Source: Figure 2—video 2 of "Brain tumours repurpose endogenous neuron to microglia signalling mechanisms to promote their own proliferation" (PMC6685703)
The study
The authors express human AKT1, an oncogene, in neural cells of zebrafish larvae (neural-specific beta tubulin promoter) and film the living, anaesthetised larvae to study these pre-neoplastic cells and their contacts with microglia.

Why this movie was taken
It follows calcium in AKT1 cells; a companion movie shows control cells expressing only RFP. GCaMP6f, a calcium sensor expressed ubiquitously (b-actin promoter), is green and brighter when calcium rises. AKT1 cells carry tagRFP (red/orange). Right: merged green and red view. Upper middle: a smaller green-only view, probably an enlarged cell of interest (not stated). Lower left: deltaF/F against time (0–300 s) for, presumably, one selected cell; the black curve is drawn in full from the start and red crosses are added as the movie advances. Spinning disk confocal, 20x objective, 1 frame per second for 5 min. No scale bar; larval age not stated for this movie.

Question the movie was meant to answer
What does the calcium signal in AKT1 cells do over five minutes?

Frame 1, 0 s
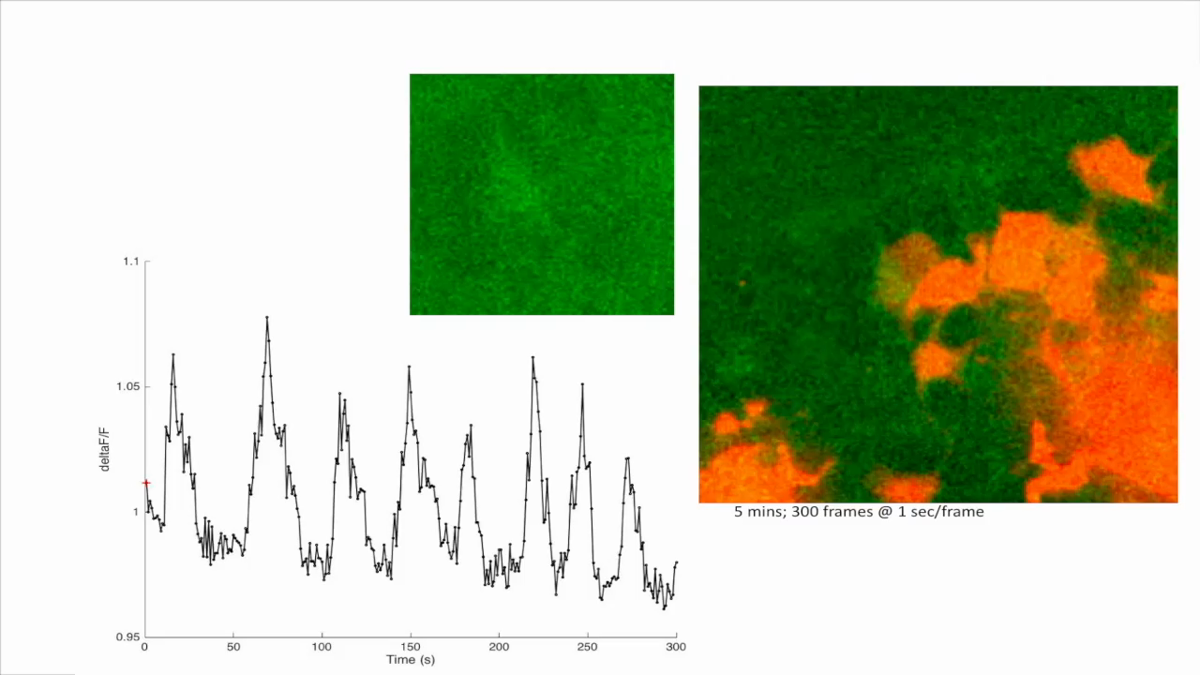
AKT1-expressing neural cells sit in the living larval brain among unlabelled neighbours, and at this first moment calcium is near rest. The oncogene drives growth and survival signalling, and other work in this model treats these cells as pre-neoplastic. Here the tagRFP-positive cells form a crowded, partly continuous mass with a few separate angular or rounded cells at its edge. Microglia are unlabelled, so their contacts cannot be judged.

In neural cells generally, pumps keep cytosolic calcium low, and it rises when plasma-membrane channels open or the endoplasmic reticulum releases its store, then falls as pumps clear it. GCaMP6f reports these changes in every cell that carries it, AKT1-positive or not. At one frame per second, the movie can follow swings lasting many seconds but not single action potentials.

GCaMP6f is dim and fairly even across the tissue. In the enlarged view one cell is only slightly brighter than its surroundings, and the cross marks about 1.01, so the axis probably shows F relative to baseline. The curve already drawn previews about eight rises of only a few percent, between roughly 25 and 55 s apart. The test is whether the cell visibly brightens with them; the source of the calcium is not shown.

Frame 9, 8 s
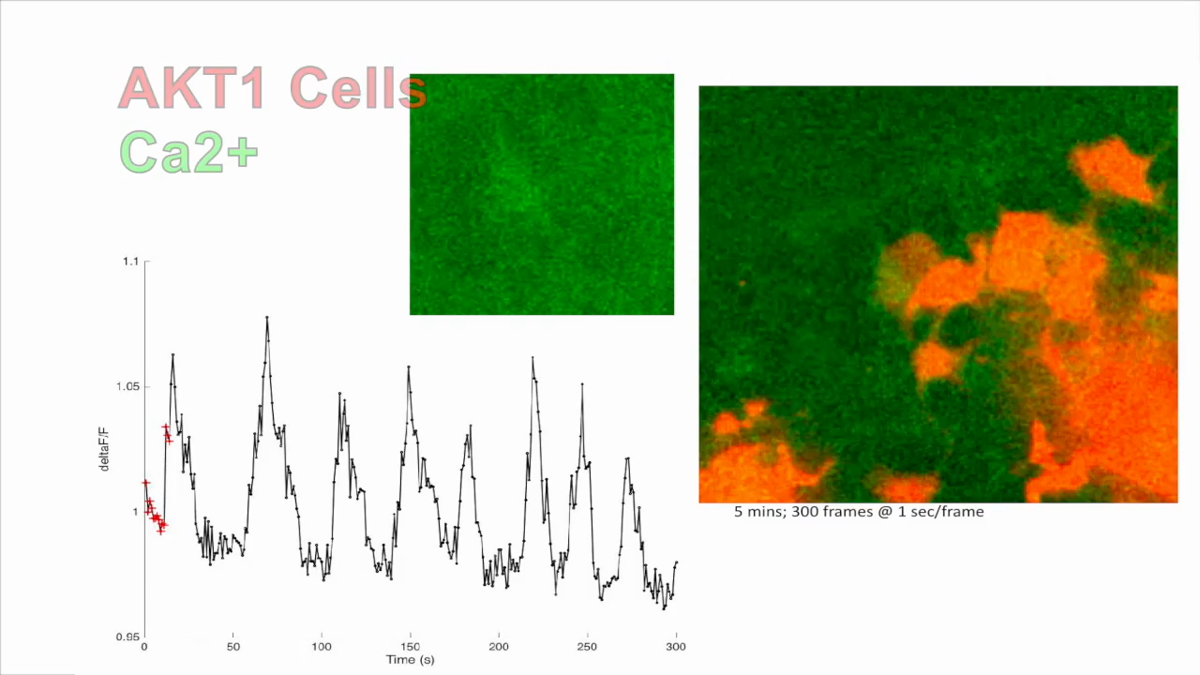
The measured cell, presumably one AKT1 cell, has begun its first calcium rise. The crosses now reach about 14 s on the plot, the clock to trust here because the display stays frozen while the title appears and then jumps ahead. Relative GCaMP6f signal first drifts from about 1.01 to 0.99, then steps to about 1.03 within a second or two near 12 s and dips slightly.

A rise this abrupt after a slow decline suits a sudden opening of plasma-membrane channels or release from the endoplasmic reticulum, outpacing the pumps; the trace cannot separate the two. A small shift in focus could also produce a step of about 4%.

Both image views still show the opening picture, so they can neither confirm the rise nor test for movement. The evidence for this rise is the trace alone.

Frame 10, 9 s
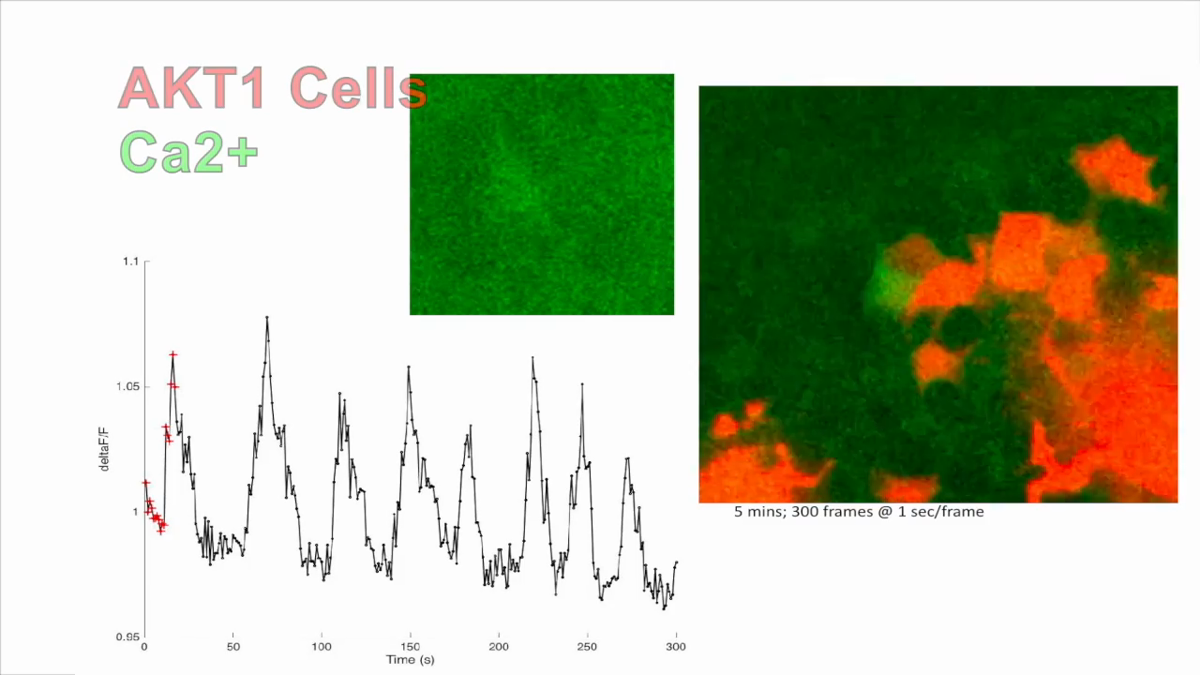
The first calcium rise reaches its peak and begins to fall. The newest crosses climb from about 1.03 to 1.06 near 16 s, then drop to about 1.05, so calcium entry or store release outpaced the pumps for only a few seconds before clearance, or closing channels, turned the signal around.

GCaMP6f now stands out in one cell at the edge of the AKT1 cluster, an angular body wedged between a rounded, faintly tagRFP-positive cell and a strongly labelled one, neither of which brightens with it. The merged view refreshes here for the first time and its background darkens, so the size of the change is unreliable, but a global shift would not favour this one cell. A calcium rise confined to it is therefore likely, and does not look like a wave through the cluster.

Its tagRFP is faint, so an unlabelled neighbour overlapping an AKT1 cell remains possible. The enlarged view has not yet refreshed, so linking this cell to the trace rests on timing alone.

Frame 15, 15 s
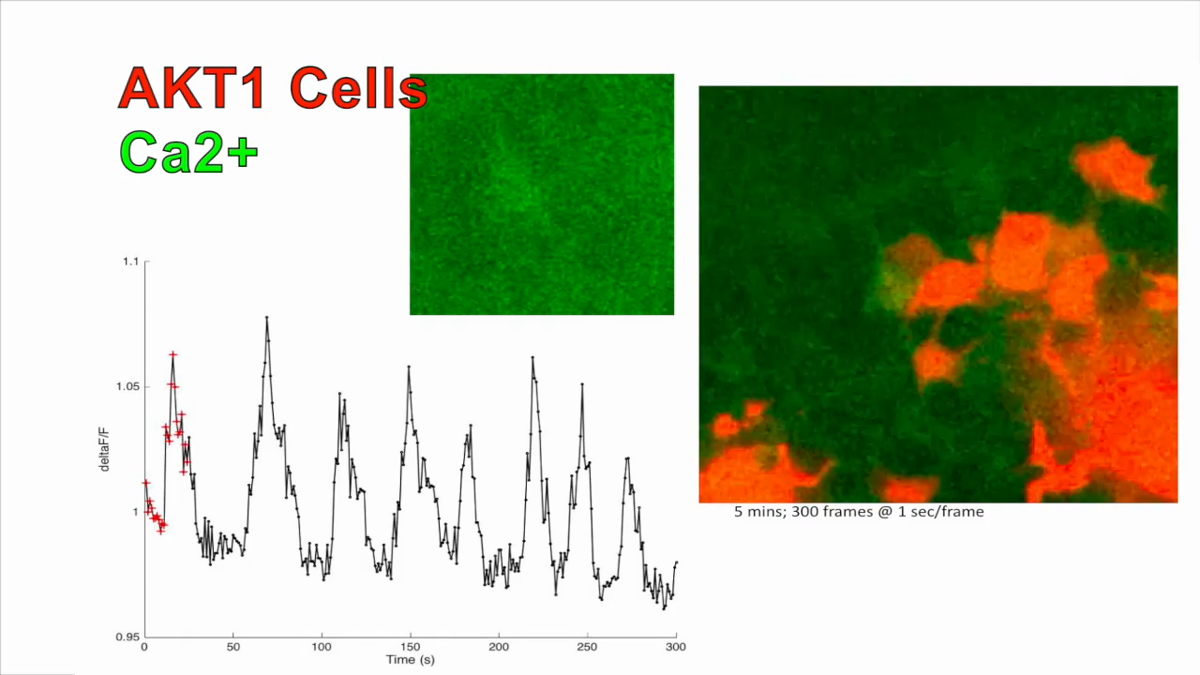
The measured cell is clearing its first calcium rise, quickly at first and then more slowly. On the trace, GCaMP6f falls from the 1.06 peak to about 1.03 within roughly three seconds, lingers there, then drops unevenly to about 1.02 by 24 s, still above the 0.99 that preceded the rise. The brief upticks are about the size of the point-to-point noise, so they need not be new calcium release.

In neurons GCaMP6f dims in well under a second after a short burst of action potentials (PMC5138832), so the slow tail probably reflects calcium itself: continued entry or release while the pumps work, or slow clearance.

The angular, faintly tagRFP-positive cell at the cluster edge dims over the same interval, while its neighbours show no matching rise. Brightening and dimming in step with the trace strengthens the case that this is the measured cell. The enlarged view still shows its opening image, so it cannot yet test this.

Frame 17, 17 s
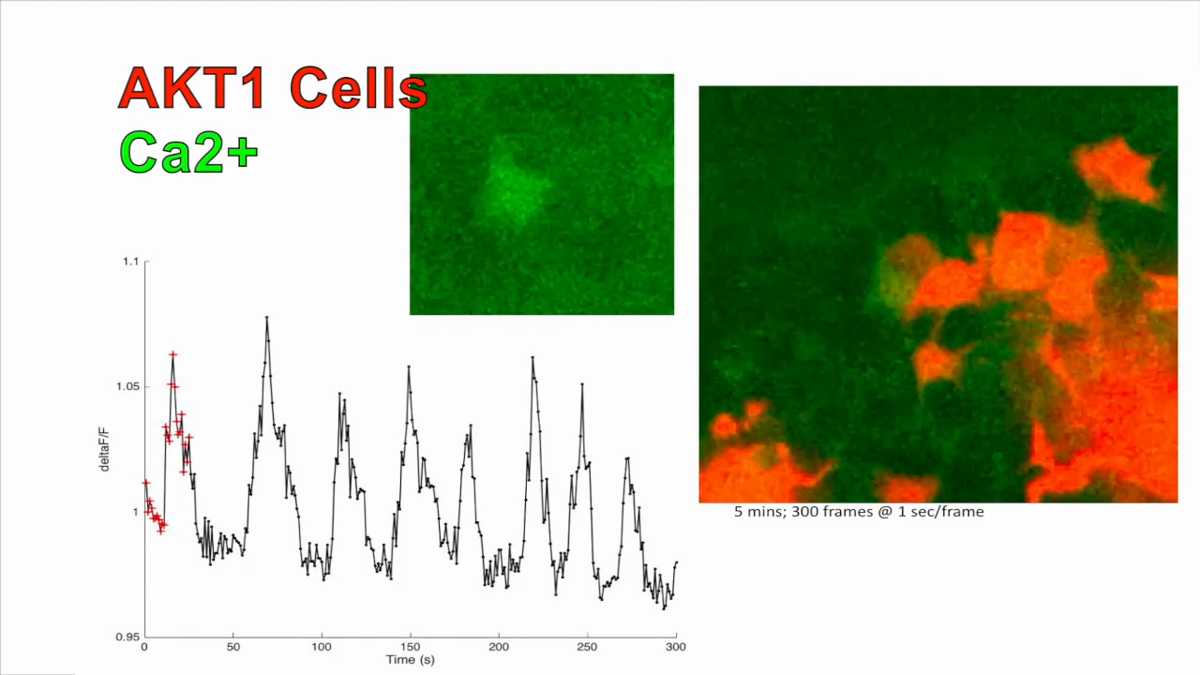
The measured cell is still in the slow tail of its first calcium rise, and nothing here shows a second one beginning. On the trace the crosses have advanced only to about 25 s, where relative GCaMP6f goes from about 1.02 to 1.03, an uptick no larger than the scatter around it. Calcium therefore stays above the 0.99 that preceded the rise, probably because residual entry or release still partly offsets the pumps.

The enlarged view refreshes for the first time and resolves one cell, an angular body with a short tapering extension, clearly brighter than the tissue around it. The sudden appearance comes from that refresh, not from a sudden calcium surge, but the brightness fits calcium that is still raised.

Its shape matches the angular cell at the cluster edge, whose extension runs along the rounded, faintly tagRFP-positive neighbour, so the enlarged cell is probably this one. The edge cell stays moderately bright and does not brighten in step, as expected in a tail.

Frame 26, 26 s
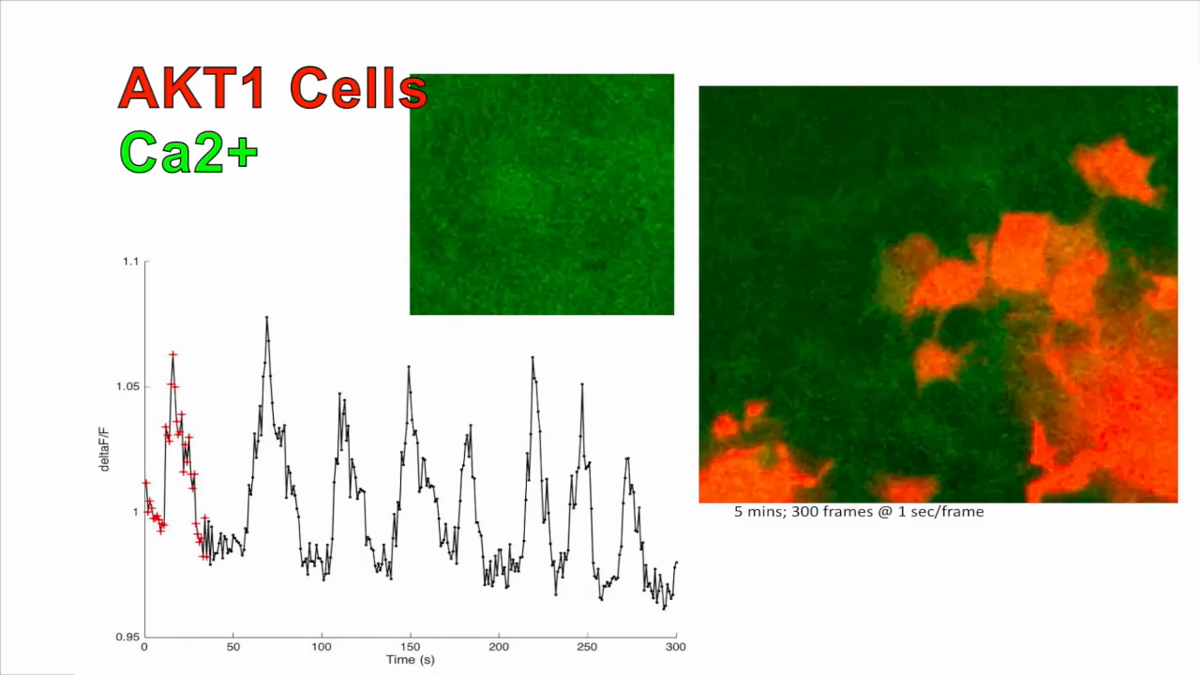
The measured cell completes its first calcium rise and returns to rest, so the pumps have finally outrun whatever entry or release sustained the tail. On the trace, GCaMP6f falls from about 1.03 at 25 s to 0.99 by roughly 30 s, then scatters between 0.98 and 1.00 until 35 s. The whole rise lasted nearly 20 s, far longer than the sensor's own decay after a brief pulse, so calcium itself probably stayed raised.

The angular cell in the enlarged view fades over the same period until it barely stands out from the surrounding tissue. This gradual dimming of one cell, in step with the trace, makes it the likely measured cell; its brightness at 17 s was therefore probably real calcium signal, even if compression made it appear abruptly.

The tagRFP-positive cells keep their positions, which argues against sideways drift. Resting slightly below the earlier 0.99 may reflect bleaching or incomplete recovery at the start.

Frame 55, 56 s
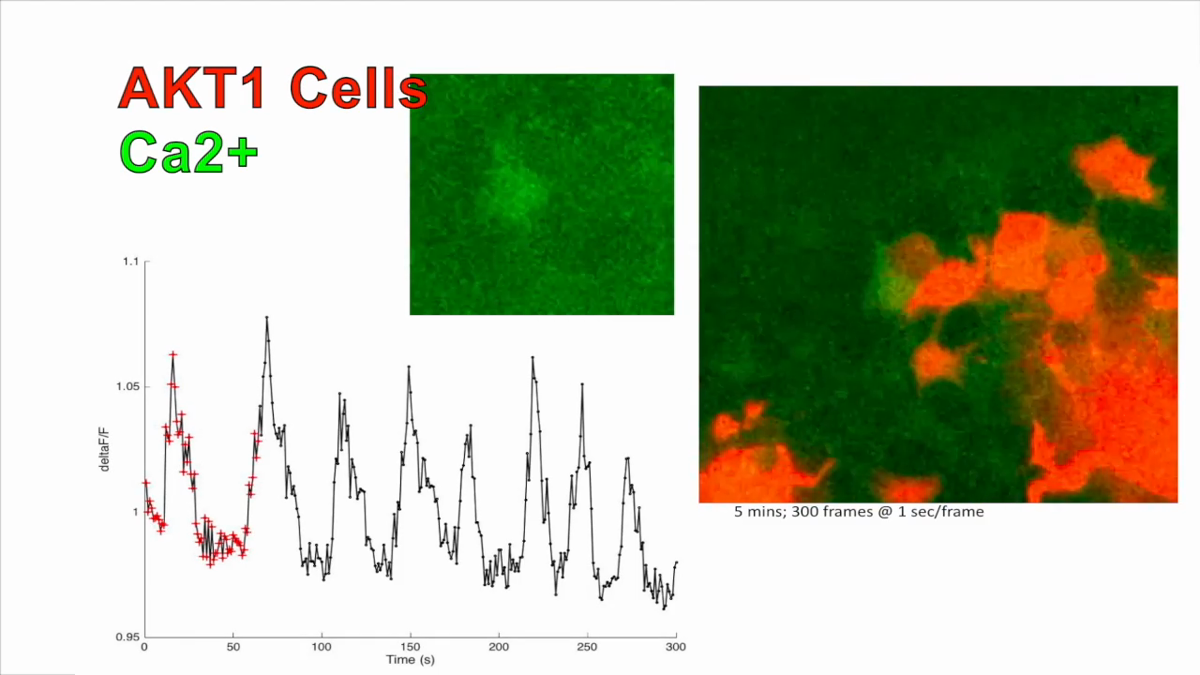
The measured cell rests for about 25 s and then starts a second calcium rise. On the trace, GCaMP6f stays between about 0.98 and 0.99 from 31 s to 56 s, then climbs to about 1.03 by 63 s. This climb takes several seconds, whereas the first rise stepped up within one or two, so calcium entry or release may be building gradually. The quiet gap could be the time that stores need to refill or release channels to recover, but the movie does not test this.

The angular cell in the enlarged view and the cell at the cluster edge both stay dim through the rest and brighten together now, so they are very likely the same cell. Its neighbours keep their brightness and position, making a focus shift or a cluster-wide wave less likely.

The brightest GCaMP6f fills a body that showed faint tagRFP at rest, and only its outer margin extends beyond that label. This favours a weakly labelled AKT1 cell, though an unlabelled one overlapping an AKT1 cell is not excluded.

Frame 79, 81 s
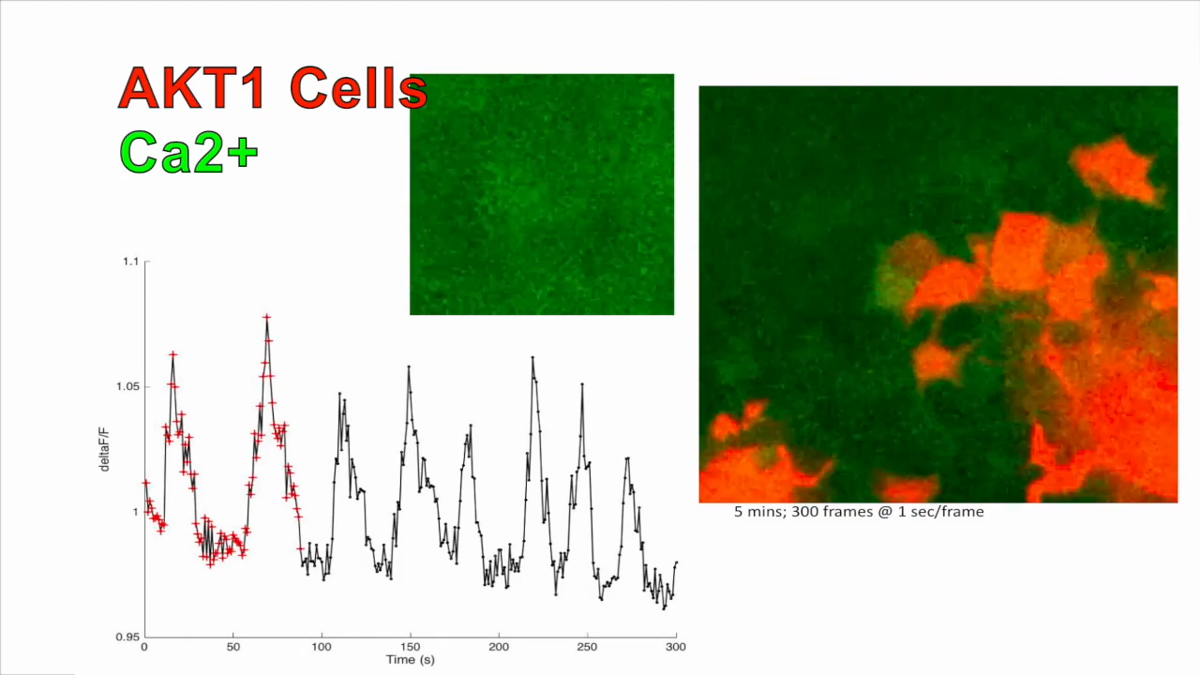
The measured cell completes its second calcium rise, larger and longer than the first. On the trace, GCaMP6f climbs from about 1.03 to a peak near 1.08 at 69 s, falls to about 1.03 within five or six seconds, holds there until about 79 s, then drops to about 0.985 by 88 s. Start to finish, this takes about 30 s, against nearly 20 s for the first.

Both rises show a sharp peak, a shoulder near 1.03 and a later fall. A brief strong phase of calcium entry or release, followed by weaker entry that holds pumps to a draw until it stops, would give this shape. Such slow events fit repeated endoplasmic reticulum release or a sustained burst of electrical activity; neither is tested here.

The angular cell in the enlarged view brightens, fades and almost vanishes along with the trace, while tagRFP-positive neighbours show no matching cycle. The rise therefore remains largely confined to one cell. Whether AKT1 drives it needs the control movie.

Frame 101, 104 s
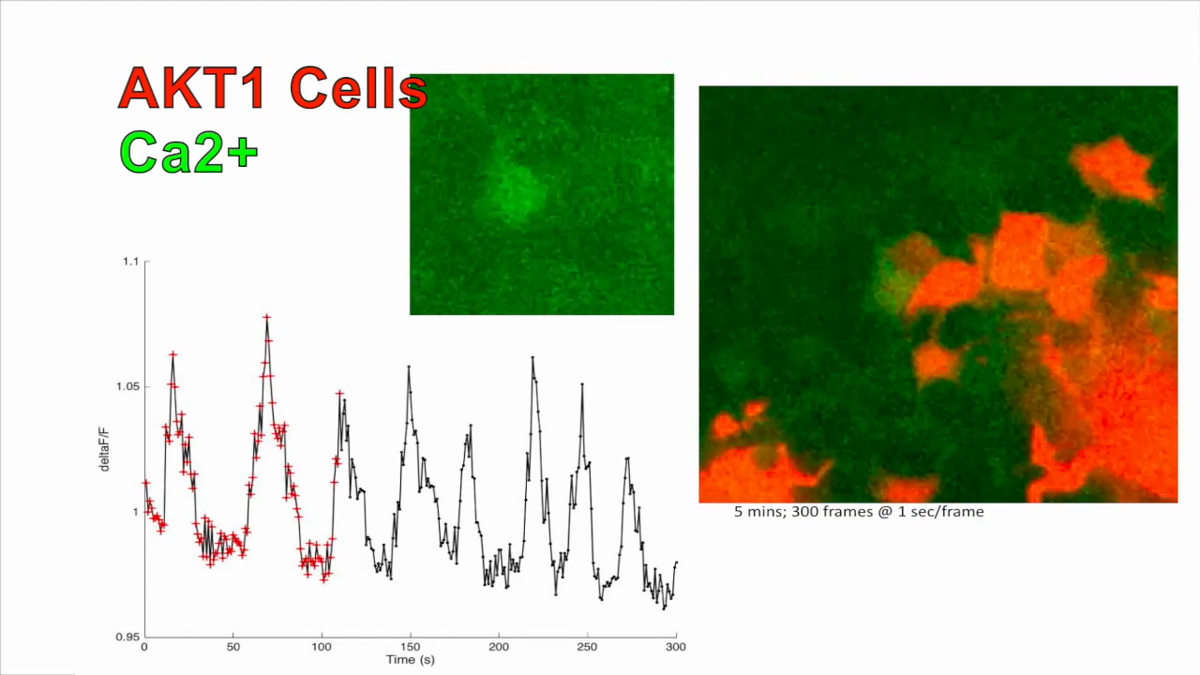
The measured cell rests for about 17 s, then fires a third calcium rise. On the trace, GCaMP6f scatters around 0.975 to 0.985 from 89 s to about 105 s, then climbs to about 1.047 by 110 s. This roughly five-second climb is faster than the second one, so calcium entry or release gathers pace differently each time.

The angular cell in the enlarged view is nearly invisible during the rest, then reappears in the same place as the trace climbs, and the cell at the cluster edge brightens again beside steady tagRFP-positive neighbours. Three matching cycles make the same cell's repeated activity far likelier than focus drift.

The shorter rest follows the larger rise, which weakens my earlier idea that store refilling sets the gap, though two gaps are few. Rises start about 45 and 49 s apart, suggesting a loose rhythm, possibly set by slow store-release feedback or recurring input from neighbours. The slightly lower resting level probably reflects bleaching.

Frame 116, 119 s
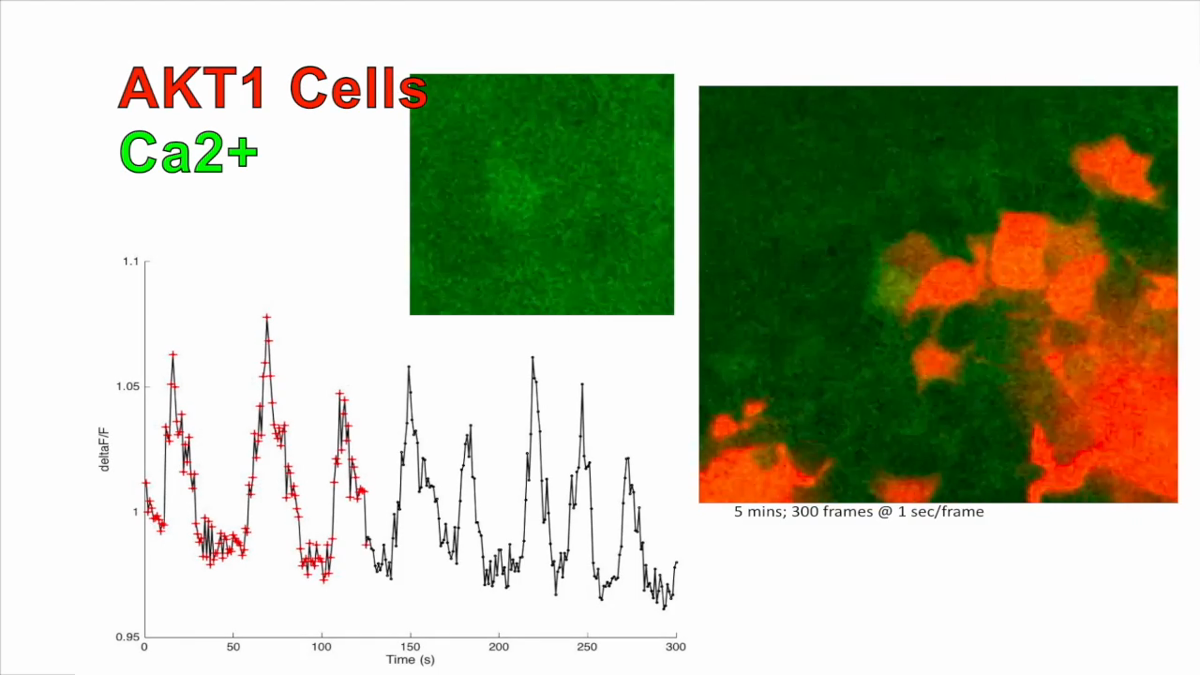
The measured cell clears most of its third calcium rise, again in stages. On the trace, GCaMP6f holds near its 1.045 crest until about 113 s, apart from a brief dip too close to the scatter to count as a separate pulse. It falls unevenly to about 1.01 by 120 s, lingers there until about 124 s, then drops to about 0.987, just above rest.

The staged fall recurs, supporting a strong phase of calcium entry or release followed by a weaker one that pumps eventually overcome. The shoulder sits lower than the 1.03 seen twice before, so that weaker phase has no fixed level; entry or release was probably smaller this time, although faster pumping would also fit.

The angular cell in the enlarged view fades into a faint patch without moving. The cell at the cluster edge also dims and still holds about half of its rise, as the shoulder predicts, while its tagRFP-positive neighbours show no matching cycle, so the activity still appears local.

